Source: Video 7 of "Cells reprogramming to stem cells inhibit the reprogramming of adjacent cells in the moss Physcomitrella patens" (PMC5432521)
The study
The authors use a laser microdissection microscope to kill the cells around chosen gametophore leaf cells, leaving single cells, pairs or rows of three alive. They film these cells to study how differentiated leaf cells change into chloronema apical stem cells, and whether neighbouring cells affect one another.

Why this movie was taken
It follows a protonema marker in an isolated pair of adjacent cells aligned parallel to the proximal-distal leaf axis. The line is RM55 #69, in which GFP is expressed from the RM55 promoter, a promoter active in protonemata but not in intact leaf cells. GFP fluorescence (green) is overlaid on bright field (grey). There is one panel. The text does not say where the pair lies in the frame; laser-killed cells remain around it. Time after isolation is printed at upper left, from 0 h to 47 h over 117 frames; the exact frame interval is not given for this file. Scale bar 20 µm.

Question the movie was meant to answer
Is the RM55 promoter active in either cell of an isolated pair, when and where, and how does each cell behave over the same period?

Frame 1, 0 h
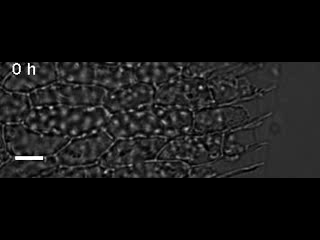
The leaf of a *Physcomitrella* gametophore is a single layer of differentiated cells, each with its own wall, a large vacuole and many chloroplasts, and normally no longer dividing. In intact tissue these cells keep their leaf identity. From other work, once the leaf is cut or neighbours die, some cells can reprogram into chloronema apical stem cells, which grow at the tip and divide to make a filament. Plasmodesmata normally connect leaf cells, so the experiment strips away the surrounding living cells and asks whether the two survivors change fate alike or influence each other. GFP from the RM55 promoter should report when either one gains protonema character.

At 0 h neither cell has visibly begun this change. No GFP is detectable anywhere, and no cell bulges out from its wall. The survivors are probably the two end-to-end cells in the middle row, which are packed with distinct, rounded chloroplasts and share a cross wall. Many surrounding cells look emptier or disordered, as expected after laser killing, but bright field alone cannot prove which are dead. Beyond the pair, open-ended walls mark the severed tissue edge. The dead cells' walls still enclose the pair, so any outgrowth would have to push into their space.

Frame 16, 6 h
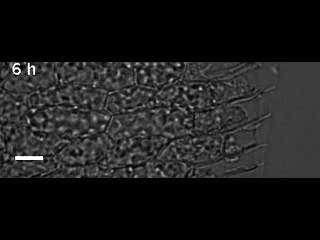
Neither survivor has visibly left leaf identity by 6 h. No RM55-driven GFP is detectable, and neither cell has bulged or gained a new cross wall. This fits a lag between losing neighbours and switching on a protonema promoter, during which any early wound signalling or change in gene expression would be invisible here.

The cytoplasm does seem active, however. Chloroplasts in the two middle-row cells change position, and by about 4 h those in the cell nearer the severed edge lie more along its side walls, leaving its middle emptier. Many particles in the surrounding cells hold their places over the same hours, which strengthens the case that the middle-row cells are the living pair. In *Physcomitrella*, chloroplasts move along both actin filaments and microtubules, so this is probably cytoskeletal transport, perhaps a response to light or wounding rather than a step in reprogramming. Focus also drifts, so the weaker chloroplast contrast at 6 h does not show chloroplast loss.

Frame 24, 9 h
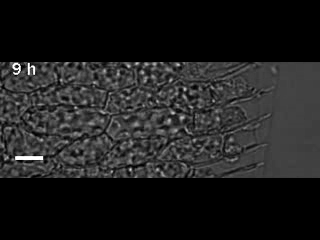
Both survivors remain in the lag before any visible fate change: through 9 h neither shows detectable RM55-driven GFP, an outgrowth or a new cross wall. Either the protonema promoter is still off or too little GFP has accumulated to see. The lag is shared, so nothing yet separates the two cells.

Their cytoplasm stays active. Chloroplasts in both middle-row cells shift from hour to hour, while granules in the adjoining rows keep nearly the same pattern, further support that these two are the living pair. In the cell nearer the severed edge, several rounded chloroplasts lie in the half toward that edge by 9 h. This could be an early polarity, since chloronema tip growth needs a polarized cytoplasm, but the arrangement keeps changing, so ordinary cytoskeletal transport explains it as well. The other cell's tapered end looks sharper and slightly farther out, but focus changes too, so growth or swelling cannot be claimed.

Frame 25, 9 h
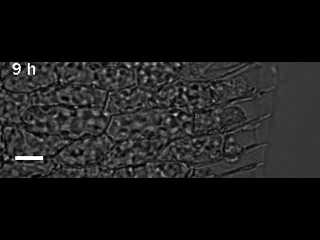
The two survivors are still in the lag, with no detectable RM55-driven GFP, bulge or new cross wall. What does change, within less than an hour, is the cytoplasm of the cell nearer the severed edge. Its chloroplasts rearrange, with several rounded ones now lying along one side wall and others staying near the end wall facing the edge, while part of the cell's middle looks emptier. Granules in the dead-looking rows beside it barely move, so this is real transport inside a living cell, although a slight focus change alters how sharp individual chloroplasts look.

Chloroplasts sit in a thin cytoplasmic layer around the vacuole, so cytoskeletal motors can probably shift them this quickly without any change of fate. Their spread along the side wall weakens the earlier hint of polarity toward the severed edge. The partner cell's tapered end has not advanced, so neither cell shows tip growth.

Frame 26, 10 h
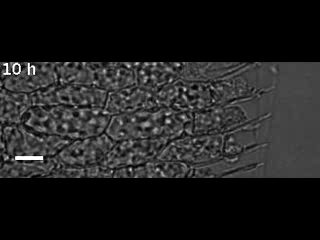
The partner cell farther from the severed edge now joins in with a conspicuous rearrangement, though neither survivor shows RM55-driven GFP, a bulge or a new cross wall at 10 h. Inside its tapered end, a dark rounded body now sits against the end wall and the nearby chloroplasts have new positions, while the wall outline has not advanced. Granules just across the walls keep their pattern, so focus alone is unlikely to explain this.

The dark body is probably one or more chloroplasts carried into the end cytoplasm along the cytoskeleton. A small retraction of the protoplast from the wall could look similar, and bright field cannot separate the two. Gathering at an end could precede polarized outgrowth, but a single rearrangement is weak evidence.

The cell nearer the edge redistributes its chloroplasts at least as much over the same step, and the row along its side wall has broken up, as expected of ongoing transport. Both cells therefore remain active without a visible fate change.

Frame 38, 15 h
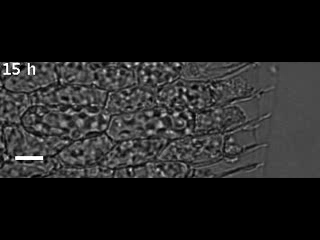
The cell nearer the severed edge is reorganizing its cytoplasm toward that edge, still with no detectable RM55-driven GFP, bulge or new cross wall in either survivor. From about 11 h its chloroplasts crowd the half facing the edge, leaving the end by the shared wall sparser. From about 12 to 13 h a rounded body forms near the far end wall, and by 14 to 15 h it is a pale-rimmed body about 10 µm across with a bright centre. Its size, and what look like strands reaching it at 14 h, suggest a nucleus with its nucleolus, though a vacuole or overlapping chloroplasts could look alike without a nuclear marker. In protonemata, nuclear position is tied to tip growth and division, so this might precede outgrowth, and it lasts longer than the earlier arrangements.

In the partner, the dark body at the tapered end has dispersed by about 11 h and cytoplasm fills that end, which argues against lasting retraction or polarity there. By 15 h its chloroplasts line a side wall.

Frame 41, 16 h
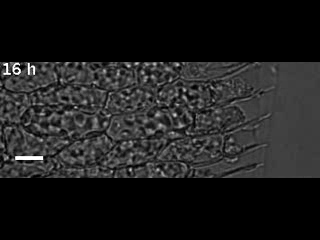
The cell nearer the severed edge is still reorganizing its edge-facing end, and neither survivor shows detectable RM55-driven GFP or a bulge by 16 h. The pale-rimmed body seen there at 15 h is lost within one frame. Dark, angular chloroplasts with bright gaps replace it, so the structure was less stable than the earlier note implied. If it was a nucleus, it may have moved out of focus or begun mitosis. A chance grouping of chloroplasts around a vacuolar space fits equally well.

By 16 h a pale, curved line borders this end region, and the cytoplasm has a slanting boundary at one corner of the end wall. These could be cytoplasmic strands, vacuole membrane or slight retraction of the protoplast. An early cell plate is possible, but only a line that stays put and spans the cell would support division.

In the partner, the side-wall row of chloroplasts breaks up and dark material returns to the tapered end, without outgrowth. Neighbouring granules hardly move, so both rearrangements are probably active transport.

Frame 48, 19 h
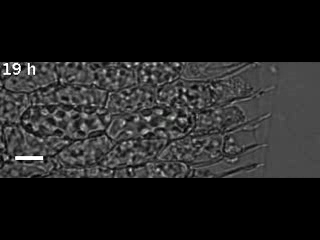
The pale curved line in the cell nearer the severed edge does not become a division wall. Between 16 and 19 h it shifts and changes shape, and by 18 to 19 h the pale boundary lies close to the end wall facing the edge. A cell plate would stay anchored once it had joined the side walls, so this was more likely a cytoplasmic strand, a vacuole margin or the edge of a slightly retracted protoplast. Chloroplasts now occupy that corner, and by 19 h the cell's end has a fuller, rounder outline. The end wall itself has moved outward by only about 0.6 µm, too little to call a bulge, although the rows on either side have not moved at all.

This cell also gives a first trace of GFP, in its edge-facing half at 18 h and again at 19 h. It is at the limit of detection, and the RM55 promoter may just be starting, but two isolated frames cannot establish that. The partner shows no such trace. Its chloroplasts keep rearranging, and its tapered end does not advance.

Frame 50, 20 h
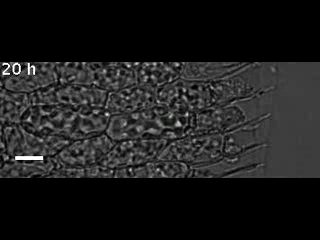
The cell nearer the severed edge may be starting to switch on the RM55 promoter, but the evidence is at the limit of detection. A very faint GFP tint lies among the chloroplasts in its edge-facing half, no stronger than the trace at 19 h, and neither the partner nor the dead cells show any. Its return to the same place in this one cell favours a real signal over colour noise, but only one that persists and brightens would show that this cell has acquired protonema character first.

Its cytoplasm keeps reorganizing. Chloroplasts first line the sides, clearing the middle, then by 20 h surround a dark area roughly 10 µm across near the far end. That area could be the nuclear region or vacuole between chloroplasts. The rounded end seen at 19 h has given way to a flatter one, so its outline reflected the arrangement of chloroplasts and protoplast.

In the partner, cytoplasm refills the corner beside the shared wall, and chloroplasts then leave a paler area there. Neither cell shows clear outgrowth or a new cross wall.

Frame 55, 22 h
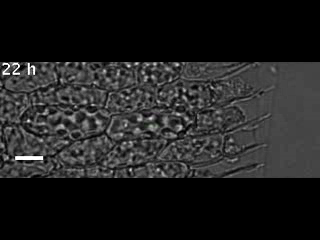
The cell nearer the severed edge is now more likely to be switching on the RM55 promoter, though its GFP is still barely above background. The faint signal fades at one point around 21 h, then returns and is clearest at 22 h. It now lies nearer mid-cell, but at this strength it can be placed only to within about 10 µm, so a real shift may be small. Free GFP would concentrate where cytoplasm is thick, so the patch could mark the nucleus or the cytoplasm around it, or a gap between chloroplasts. The dark area near the far end at 20 h breaks up within about an hour, so it was not a fixed structure.

The same cell has begun to press outward. Its edge-facing end wall lies about 1 µm farther toward the edge than at 16 h and displaces the dead neighbour's contents, while the rows alongside stay still. Turgor bowing a wall that has lost its living neighbour, or wall loosening, would explain this slow creep.

The partner shows no detectable GFP, and its tapered end has not advanced. Its chloroplasts spread across the cell face and look more distinct by 22 h, through transport and probably some focus change. Neither cell has a new cross wall.

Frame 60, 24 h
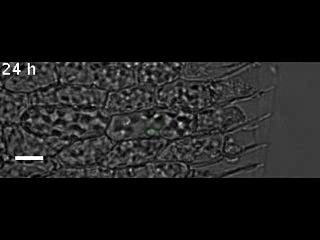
The cell nearer the severed edge now most likely has the RM55 promoter on, making it the first of the pair to show protonema character. GFP stays above background in this cell from 22 to 24 h, is clearest around 23 h and remains weak, as expected if reporter is only starting to accumulate.

The signal does not fill the cell. It occupies a patch roughly 10 µm across near mid-cell, at one point star-shaped between chloroplasts, with pale strands leading outward. This suggests the nucleus or the cytoplasm cradling it, especially if the reporter is nuclear-targeted, which the background does not say. By 24 h the patch looks more broken up around chloroplasts near one side wall, so dimming there may be masking or focus rather than loss of expression.

Chloroplasts also leave much of the half beside the shared wall and crowd toward the edge, a possible renewed polarity, though earlier ones reversed. The end wall on that side keeps its slight outward displacement, about 1.5 µm since 16 h, but no tip protrudes. The partner shows only chloroplast rearrangement and no detectable GFP. Neither cell divides.

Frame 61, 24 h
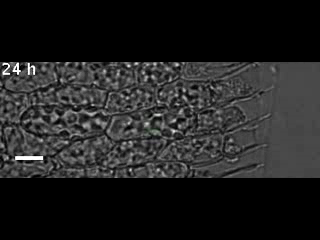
The cell nearer the severed edge keeps its weak RM55-driven GFP while its chloroplasts move around it, which strengthens the case for real promoter activity. In well under an hour, the signal stays mid-cell beside one side wall. It is strongest over a pale oval body about 6 µm long, which persists with only a slight shift. A nucleus pressed against the wall, or the cytoplasm around it, would explain a fixed signal among moving organelles, but a gap between chloroplasts remains possible. The GFP has not clearly brightened, so reporter is probably still accumulating slowly.

Around it, a rounded pale-rimmed grouping gives way to two distinct chloroplasts along the side wall, and others reappear in the half beside the shared wall. This weakens the renewed polarity suggested in the last note.

The partner's chloroplasts also rearrange, with some now along its side walls, though sharper focus exaggerates the change. A pale-rimmed round body about 8 µm across with a central dot lies mid-cell there, probably its nucleus with the nucleolus. The partner shows no detectable GFP, and neither cell has a protruding tip or new cross wall.

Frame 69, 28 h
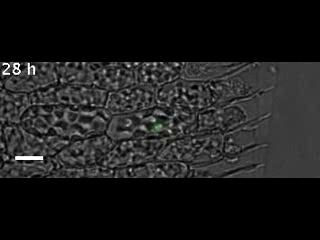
The cell nearer the severed edge has now clearly switched on the RM55 promoter and so gained protonema character by this marker. The signal strengthens from 25 h, is unmistakable by 26 to 27 h and holds at 28 h. A steady rise over hours fits ongoing reporter synthesis and rules out colour noise.

GFP stays in a compact patch roughly 10 µm across, which moves a few micrometres from the side wall to the cell's midline by about 26 to 27 h. Chloroplasts crowd around it and leave much of the half beside the shared wall sparse. This is probably the nucleus in its surrounding cytoplasm, drawn inward by the cytoskeleton. In other vacuolate plant cells such centring often precedes division, but no mitosis is visible here. The end wall has crept about 1 µm farther toward the edge since 24 h, so promoter activity and a slow outward push now overlap, both before division.

The partner's chloroplasts rearrange around a pale-rimmed round body, probably its nucleus, that holds its place mid-cell. A trace of GFP lies over this body at 27 h, in one image only and as faint as the responding cell's first trace. It may be fleeting promoter activity or noise, so the partner cannot yet be called positive.

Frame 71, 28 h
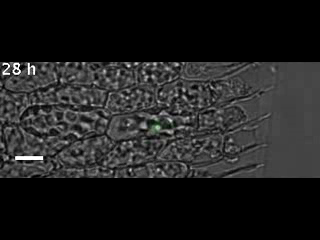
The cell nearer the severed edge keeps the RM55 promoter's product in place at mid-cell while the organelles around it rearrange. In well under an hour its GFP neither clearly brightens nor moves away. The brightest part stays as a core several micrometres across, and fainter signal reaches toward the edge, over or around a rounded dark body that becomes more distinct there. The core is probably the nucleus or thick cytoplasm beside it, and the fainter signal could be GFP in cytoplasm wrapped around chloroplasts, so the reporter may not be confined to the nucleus.

Pale strands now run from this cluster toward the far end wall, possibly cytoplasmic strands that hold the nucleus in place. The half beside the shared wall stays sparse. No line spans the cell, so division is not evident. The end wall stays slightly bowed toward the edge, nearly 3 µm beyond its position at 16 h, without a protruding tip.

The partner's chloroplasts shift, with more lining one side wall, and it shows no detectable GFP at this point.

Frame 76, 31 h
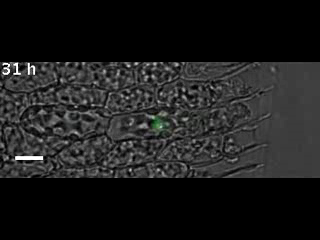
The cell nearer the severed edge breaks out into the dead neighbour's space. By 29 h the cytoplasm between its GFP patch and the end wall has become finely granular, and that wall has been pushed about 3 µm outward since 16 h. At about 30 h the wall drops out of view within one image interval. The dead cell's granules beyond it, fixed for 30 hours, are rearranged, and its rounded far end is driven about 4 µm toward the edge between 28 and 31 h. A faint haze of GFP reaches about 6 µm past the old wall at 31 h, so this cell's own cytoplasm has probably entered. Walls in neighbouring rows stay sharp and still, so focus alone cannot explain this. The change spreads about 20 µm in under an hour, too fast for ordinary tip growth. A strained wall probably gave way under turgor, or an outgrowth that began out of focus came into view.

RM55-driven GFP stays mid-cell and brightens modestly, consistent with continuing synthesis. A curved line borders its edge-facing side at 31 h, probably the margin of perinuclear cytoplasm; nothing yet clearly spans the cell.

The partner rearranges its chloroplasts without outgrowth. A trace of GFP returns over its probable nucleus in several images from 29 to 31 h and not over dead cells, so weak promoter activity there is possible, though it is near the detection limit.

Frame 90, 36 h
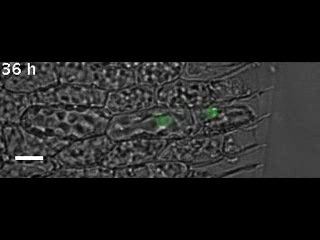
The cell nearer the severed edge divides, separating an edge-facing daughter, probably a new chloronema apical cell, from a basal one. Its brightening, compact GFP patch first travels about 13 µm toward the edge by 33 h, then spreads at 34 h into a faint cloud that extends beyond the place where the old end wall stood. By 35 h two compact GFP patches about 30 µm apart flank a new, slightly curved cross wall, which persists at 36 h. Dispersal followed by two patches fits nuclear envelope breakdown, mitosis and GFP re-entry into daughter nuclei, so the reporter is probably largely nuclear. The phragmoplast presumably built the wall, though it is not labelled. It stands within about 3 µm of the old end wall, at the neck of the outgrowth. Its curvature and its absence from 31 to 33 h argue against the old wall simply returning to focus. The basal nucleus then moves back about 4 µm.

The edge-facing daughter holds a GFP-positive nucleus and chloroplasts. Living cytoplasm reaches the rounded end of the former dead neighbour by about 33 h, and that end then advances only 1 to 2 µm.

Clear promoter activity preceded division by about ten hours. The partner does not divide or grow out, and the trace of GFP over its probable nucleus recurs until 34 h and then disappears. In cut leaves, a reprogramming reporter also rises and then declines in edge cells that never protrude (PMC5290140), but here the trace is too weak to prove such a reversal.

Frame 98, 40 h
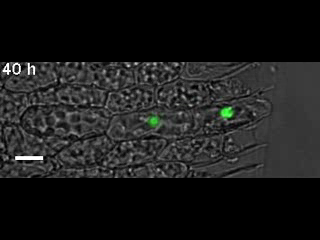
The edge-facing daughter is now clearly tip-growing, as expected of a chloronema apical stem cell. Its end barely advances until about 38 h, then a smooth, pale dome extends past the old granular end and reaches the severed leaf margin by 40 h, roughly 12 µm farther out. The sudden appearance around 38 h may partly be the dome coming into focus. Chloroplasts lag behind this clear apex, where vesicles probably deliver new wall material.

The apical nucleus moves about 10 µm in the same direction, keeping a similar distance from the tip, probably through cytoskeletal positioning. The cross wall stays put, though it looks fainter by 40 h, so elongation occurs beyond it. The basal nucleus moves several micrometres the opposite way, and its GFP becomes more compact.

RM55-driven GFP brightens most in the apical nucleus, fitting stronger expression there, or faster nuclear re-import after mitosis. The partner shows no outgrowth or division, only chloroplast rearrangement. A trace of GFP reappears over its probable nucleus around 38 to 39 h but does not build up, so the two survivors' fates are diverging further.

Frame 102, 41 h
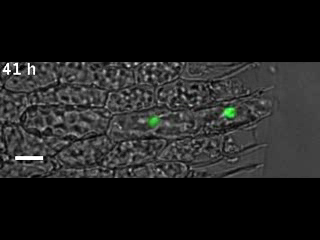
The edge-facing daughter continues as a polarized chloronema apical cell, its nucleus following the growing end. This nucleus moves roughly 2 to 3 µm further toward the severed margin while keeping strong RM55-driven GFP. The dome fades as it grows or tilts out of the focal plane, but its faint rim can still be followed and moves about 4 to 5 µm outward in an hour and a half. Tip growth therefore continues without a pause, at roughly 3 µm per hour, and granular cytoplasm now shows close behind the rim.

The basal daughter's nucleus stays in place, with weaker GFP that only fluctuates, so the cytoskeleton is repositioning just the apical nucleus at this stage. The cross wall between them sharpens and then blurs without moving, so its fainter look at 40 h was focus rather than a change in the wall.

The partner remains alive without adopting this fate: its chloroplasts rearrange, some now lying along a side wall and the tapered end, but it shows no outgrowth or division. One image at 41 h again has a trace of GFP over its probable nucleus, with no sustained signal.

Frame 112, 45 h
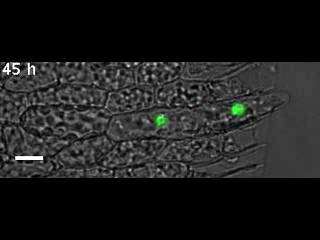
The edge-facing daughter keeps elongating as a chloronema apical cell, and by 45 h its smooth, tapered dome projects past the severed leaf margin into open medium. Its tip advances about 10 µm in four hours, close to 2.5 µm per hour, although its rim is faint from 42 to 44 h. Chloronemata are known to be the slower-growing of the two protonemal filament types (PMC3476433), which such a modest rate fits. Turgor probably drives this, with actin-guided vesicles supplying wall material at the pale apex while dark chloroplasts stay behind.

The apical nucleus follows steadily by about 6 µm, with its RM55-driven GFP strong and slightly brighter. The basal nucleus now also moves about 5 µm toward the cross wall, reversing its earlier retreat, so both daughters reposition their nuclei. Its weaker GFP merely fluctuates.

The partner's rounded chloroplasts spread over its face, showing a living cell, without outgrowth or division. Its GFP does not rise above an occasional trace at 45 h.

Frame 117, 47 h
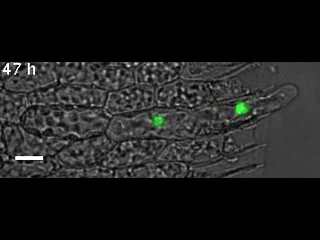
The edge-facing daughter continues to tip-grow as a chloronema apical cell, its rounded dome advancing steadily by about 6 µm in two hours. The dome stays in focus throughout, so this rate near 3 µm per hour is well supported and is similar to or slightly faster than that of the preceding hours. The tip also veers slightly to one side, perhaps because it is now free of the old walls.

Its nucleus barely moves until about 46 h, then follows by roughly 3 µm. The gap to the tip therefore widens by a few micrometres, so the nucleus is not held at a strictly fixed distance. RM55-driven GFP stays strong there. The basal nucleus slips back about 2 µm from the cross wall, and its GFP flickers without a trend, so its position is still unsettled.

The partner's chloroplasts keep rearranging, but it ends the movie with no detectable GFP, outgrowth or division. Only one survivor changed fate within 47 h. Inhibition by that neighbour is possible, but slower reprogramming or its position farther from the edge could also explain this.

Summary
Two leaf cells that survive laser killing of their neighbours follow different paths. Only these two keep moving their chloroplasts, while the surrounding contents stay fixed. The cell nearer the severed edge shows a trace of GFP from the RM55 promoter at 18 to 20 h, probable GFP at 22 to 24 h and unmistakable GFP by 26 to 28 h, so it gains protonema character by this marker. Over the same hours its edge-facing end wall creeps about 3 µm outward, pushing the dead neighbour's remains.

At about 30 h that wall drops out of view within one image interval, and this cell's cytoplasm enters the dead neighbour's space. The GFP patch, probably the nucleus, moves about 13 µm edgeward and disperses at 34 h. By 35 h two patches flank a new cross wall at the neck of the outgrowth, close to the old end wall. From 38 to 47 h the edge-facing daughter tip-grows at roughly 3 µm per hour, like a chloronema apical cell. The partner only rearranges its chloroplasts, with at most a trace of GFP.

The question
Yes, the RM55 promoter becomes clearly active in one cell, the one nearer the severed edge. The 0 and 15 h frames show no GFP, 24 h shows weak signal, 31 h a compact bright patch, and 47 h GFP in both daughters. Clear activity precedes division by about ten hours and also precedes breakout and tip growth, but the first trace coincides with the start of the slow push on the end wall.

The partner never grows out or divides. A trace of GFP recurs over its probable nucleus at 27 h, repeatedly from 29 to 34 h and occasionally until 45 h, never over dead cells. It is as weak as the responding cell's first trace, so brief, weak promoter activity is possible but not established.

The movie answers when, where and how each cell behaves clearly for this pair, although exact onset is limited by detection. It cannot show why the partner stays largely unchanged: inhibition, position and slower reprogramming all remain possible.

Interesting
The partner may have started the same programme and failed to sustain it. In cut leaves, edge cells that never protrude also raise a reprogramming reporter and then lose it (PMC5290140). Confidence is low, because the trace is near the detection limit. Raw fluorescence from several pairs, and killing one member at different times, would separate an aborted start from no start.

The responding cell lies nearer the severed edge and grows toward it. If this is the leaf's cut base, a proximal-distal polarity, perhaps involving auxin, could bias which cell changes. Confidence is low from one pair. Isolating pairs at different distances from the cut would test position.

Outgrowth seems to have two phases: hours of slow wall displacement, then a breakout far faster than the later tip growth. A wall yielding suddenly to turgor would explain this, though an outgrowth rising into focus could look similar. The displacement is clear, its cause is not. Imaging in depth with a plasma-membrane marker, with and without lowered turgor, would decide.

The basal daughter keeps GFP, usually weaker, but does not grow out by 47 h. It may have protonema character without apical stem-cell activity, though inherited, stable GFP would look similar. Confidence is moderate. A short-lived reporter would test continuing expression, and ablating the apical daughter would show whether it restrains its sister.

